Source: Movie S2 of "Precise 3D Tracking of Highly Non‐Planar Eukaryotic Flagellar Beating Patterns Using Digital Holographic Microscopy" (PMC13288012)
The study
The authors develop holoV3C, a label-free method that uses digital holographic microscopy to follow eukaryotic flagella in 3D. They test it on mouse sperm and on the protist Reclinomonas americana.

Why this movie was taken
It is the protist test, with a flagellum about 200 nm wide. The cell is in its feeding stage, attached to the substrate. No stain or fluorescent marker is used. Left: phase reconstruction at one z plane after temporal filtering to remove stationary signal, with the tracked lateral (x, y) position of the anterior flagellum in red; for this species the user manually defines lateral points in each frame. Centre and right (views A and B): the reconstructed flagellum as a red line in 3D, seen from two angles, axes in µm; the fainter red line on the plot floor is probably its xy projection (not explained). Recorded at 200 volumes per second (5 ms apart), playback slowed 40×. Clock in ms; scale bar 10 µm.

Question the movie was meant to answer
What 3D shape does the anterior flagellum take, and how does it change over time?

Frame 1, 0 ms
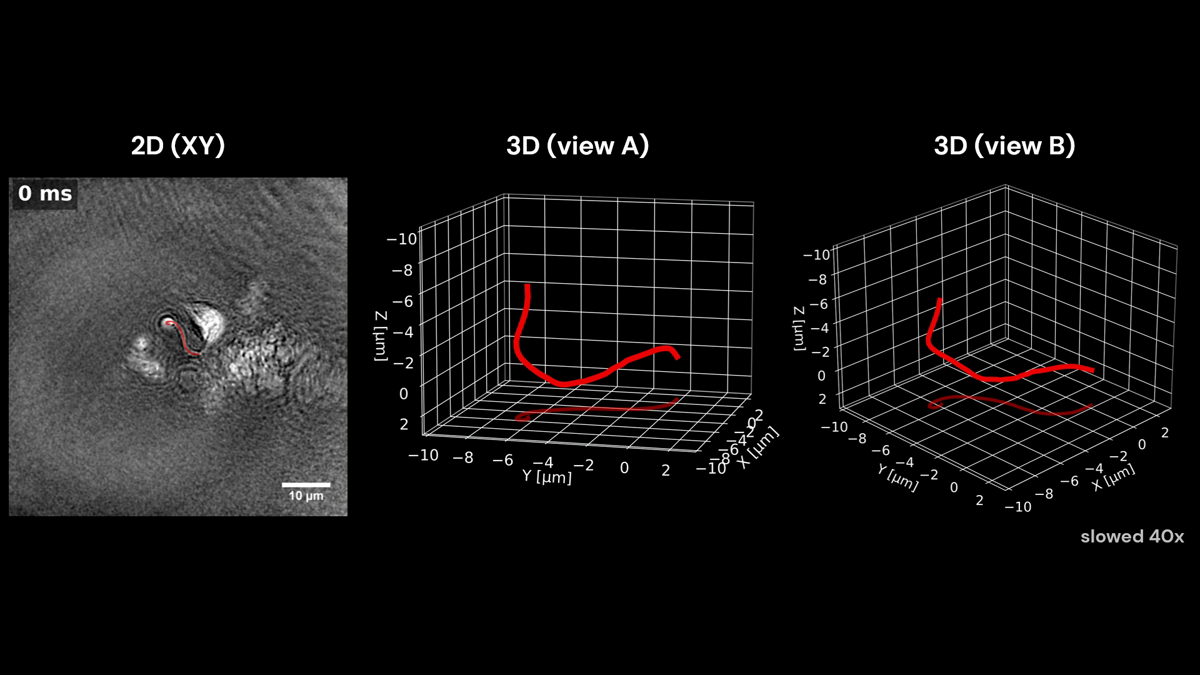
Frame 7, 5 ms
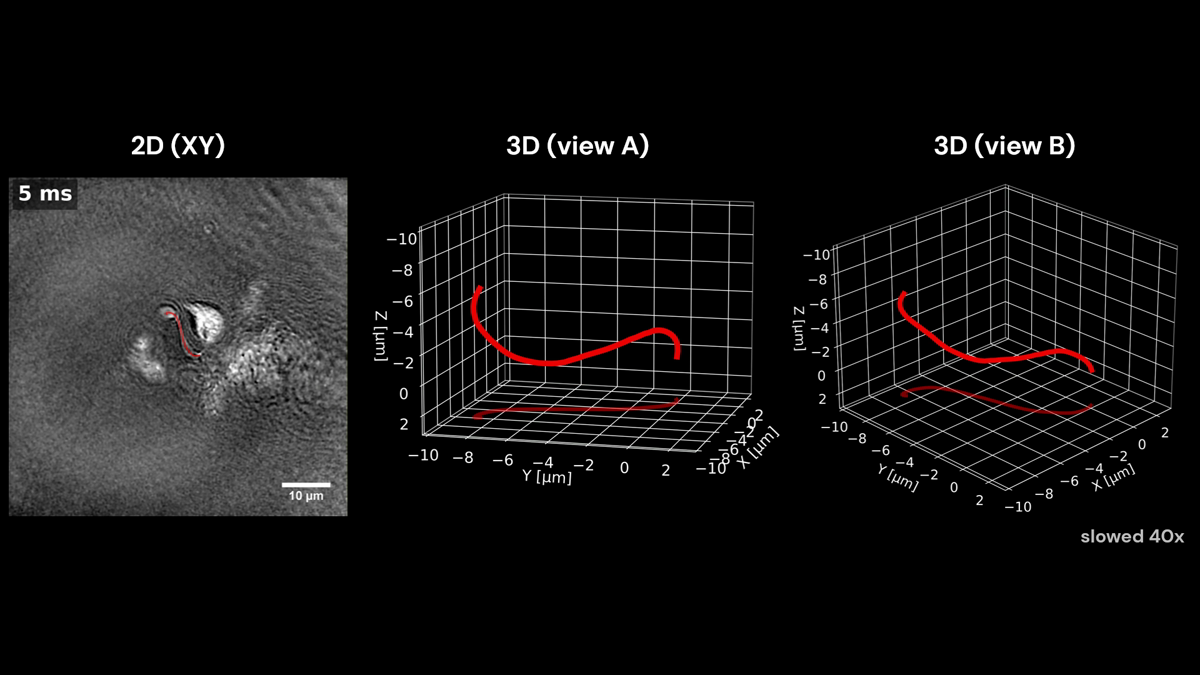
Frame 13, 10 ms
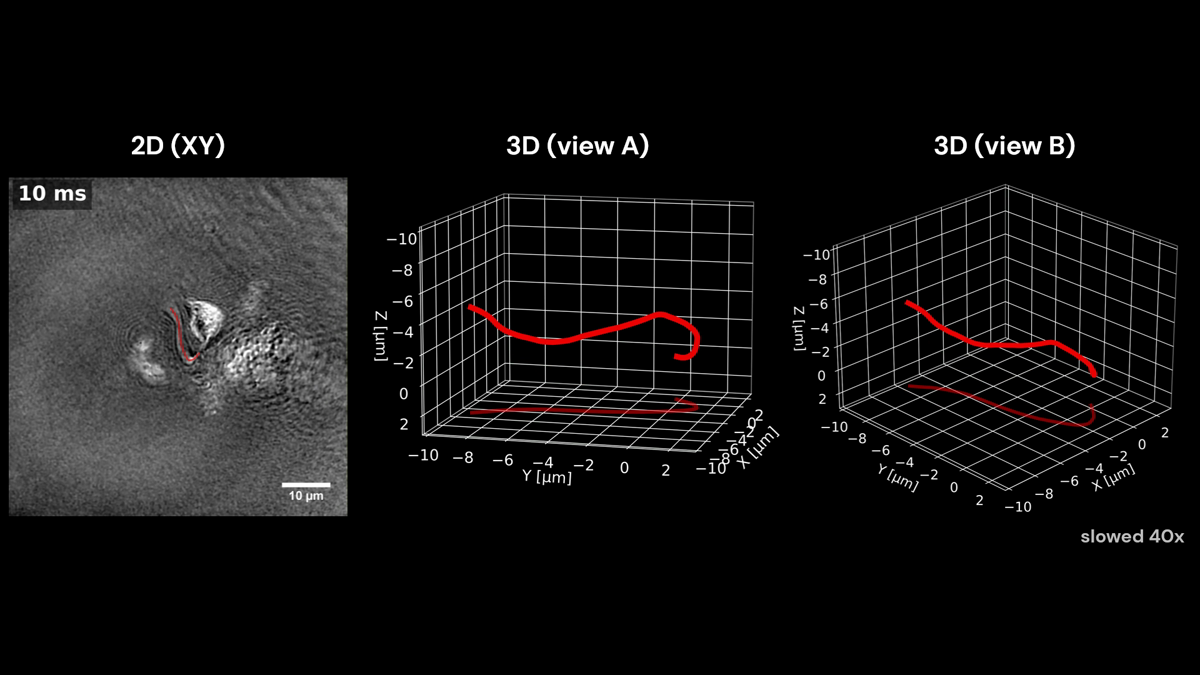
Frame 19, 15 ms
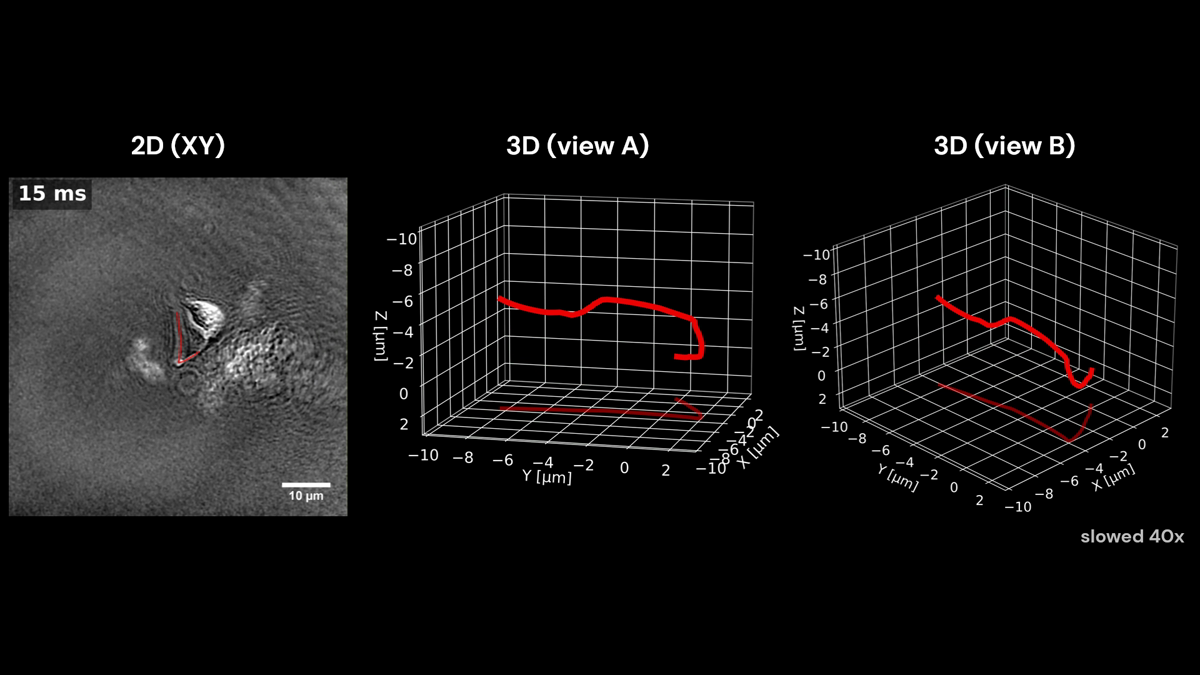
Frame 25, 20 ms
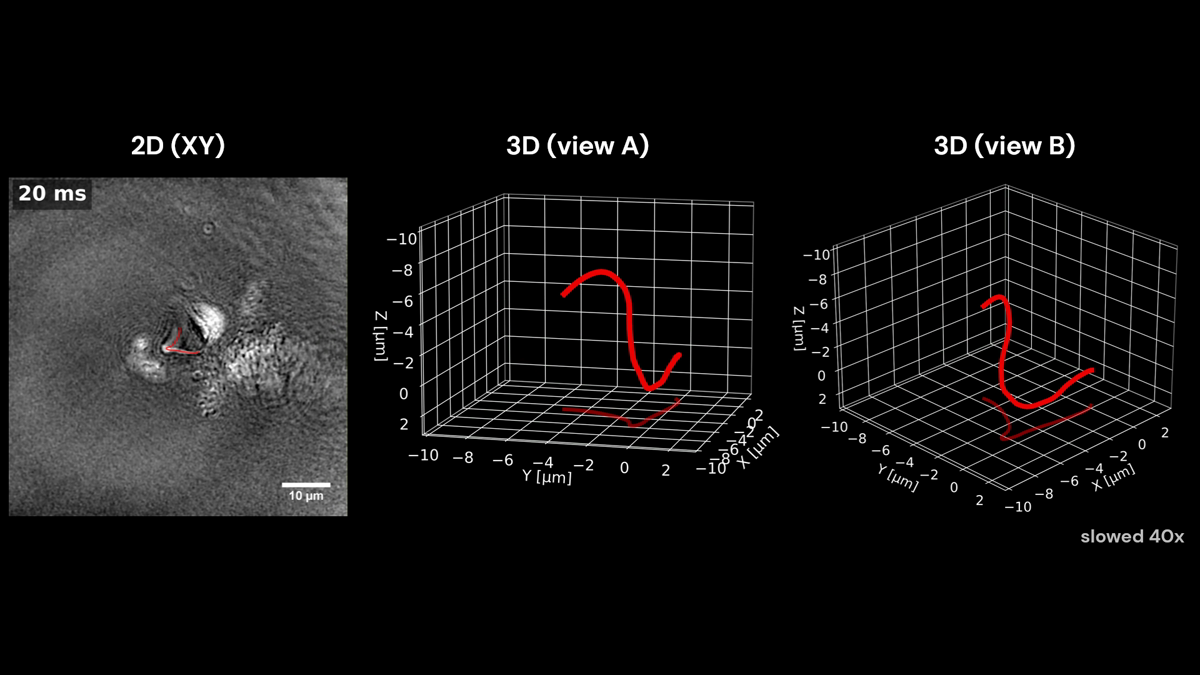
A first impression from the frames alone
The wave alternates between a nearly planar and a twisted shape within each beat. Seen: most of the curve lies close to one steep plane around 0, 5, 30 and 35 ms, but leaves it at the V (15 and 40 ms) and most strongly at 20 ms. The V deviation occurs in both beats; the 20 ms shape is sampled once. Established: sequential activation of doublets should give a helical bend, whereas many flagella hold a bending plane. Inference: the beat may be a hybrid in which the bend leaves the base in one plane and rotates into another as it travels, instead of a uniform helix or a tilted planar wave.

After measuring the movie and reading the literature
Protist flagellum flattens and twists each beat
In one feeding Reclinomonas cell, the tracked front flagellum is fairly flat in six of nine recorded shapes and more twisted in three, much as in human sperm, while the plane of its bending swings round during the beat.

The question was whether the feeding flagellum of Reclinomonas alternates between flat and twisted shapes within each beat, and whether the twist travels with the bend. The second part could not be shown: it needs tens of beats, several cells and a z error measured on this flagellum. The movie has one cell and nine volumes, looped three times.

I calibrated the two plots from their grids and rebuilt the nine curves. Shapes match best at 30 ms lag, then 25 ms, so the beat is about 28-29 ms and one and a half are shown.

The alternation is seen in the tracked curves: the non-planarity ratio is 0.16-0.25 in six of nine volumes and 0.36, 0.48 and 0.31 at 15, 20 and 40 ms. 'Flat' is relative, since all nine exceed what 0.25 µm of z noise gives, and eight of nine exceed 0.5 µm. With 1 µm only 20 ms is clear. The 40 ms case also depends on basal z detail and the 20 ms case on the distal fifth.

Bending direction turns one way. The tracked bend goes from 210 degrees near the base to 17 degrees at 0.71 of the length, in six of seven steps, and the next bend follows in two of two. At nine of nine positions curvature turns in that sense, at a third of a perfect helix; a wave held in one fixed plane does not do this.

I first took this as support for twist, but it is not. Flattening each volume into its own plane leaves most of the turning, eight of nine positions. A flat flagellum whose plane swings would look similar, so the twist rests on the out-of-plane test alone. Cubic smoothing of z also reverses two basal positions. Much of the turning happens while the bend is almost stationary, from 10 to 20 ms.

Axial error remains the main doubt: length varies from 15.4 to 18.3 µm, xy points were placed by hand, and the published error is for sperm. Phase brightness follows steepness overall, but imperfectly. No cause or doublet mechanism is tested.

The paper overlays the same curves in Figure 6d and calls them highly non-planar; I found no torsion or planarity analysis in the parts read. Human sperm show the same alternation, 0.1-0.6 with mean 0.28, against 0.26 here. I rate this a new case of a known kind.

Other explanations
1. Flat at every instant, with the plane swinging. For: explains most of the turning; successive best planes differ by 66 and 59 degrees around 20 ms. Against: 8 of 9 volumes exceed the flattened-copy limit at 0.5 µm z noise. Not excluded at 1 µm except at 20 ms. About 15%.
2. Axial or hand-tracing error makes the twist. For: length 15.4-18.3 µm, a spread of 17% of the mean; 40 ms depends on basal z detail and 20 ms on the distal fifth; no error is published for this flagellum. Against: brightness follows steepness (mean rank correlation 0.74) and shapes recur at 30 ms lag. Limits of that check: the red overlay is printed there, and the brightest and steepest points disagree at 0, 5 and 35 ms. About 20% as main cause.
3. Fixed planar, merely tilted beat. Against: outside its null to 1 µm noise. Under 5%.
4. Uniform helix. Against: turning about a third of circular; writhe near zero in most volumes. Under 5%.
5. Two flat pieces twisted together, as in human sperm. Two planes fit 9 of 9 shapes to 0.05-0.15 µm rms, 20-71 degrees apart, but two planes always fit better than one. Compatible with the preferred reading.
6. Deflection by the body or by the posterior flagellum's flow: not testable here.

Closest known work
PMC8249298 (opened), nearest: human sperm by holography. Same ratio, oscillating between 0.1 and 0.6, mean 0.28 +/- 0.10 (17 cells), travelling torsion waves, shapes approximated by two flat segments; the authors argue this may be general. Here 0.16-0.48, mean 0.26, 1 cell. What is left as new is only the organism and the one-sense turning of its bending direction; travelling torsion was not shown here.
PMC8075587 (opened): Euglena, travelling torsion peaks of alternating sign, explained by axoneme against paraflagellar rod. Alternating peaks not resolved here.
PMC12423646 (opened): Pseudobodo 3D feeding beat with simulation-inferred twist-torsion waves; a hairy flagellum. In passages read, jakobids are covered for the vaned posterior flagellum.
PMC8048621 (opened): review; planar bends joined by torsion and helicoid beating are known in long sperm flagella.
PMC6023239 (search abstract only): z excursions travel along mouse sperm flagella.
PMC11145212 (excavate foraging): not open, so a jakobid description there cannot be ruled out.

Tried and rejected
Segment dihedral angles: unstable where bending is small. Length constancy as a z-scale check: variation is least at factor 1.2, 4-5% for 1.0-1.4, so no clear mis-scaling. Floor trace at the wall position failed; it fits at z = 3.0. First curvature Monte Carlo gave no output; rerun with fewer draws. Own-plane flattening, added on review, removed the turning as evidence for twist. My first draft listed a 51-degree value that belongs to another bend, and said 35 ms passes the 1 µm noise limit; it does not; both are corrected. Absolute handedness not assigned: sign of z unknown.

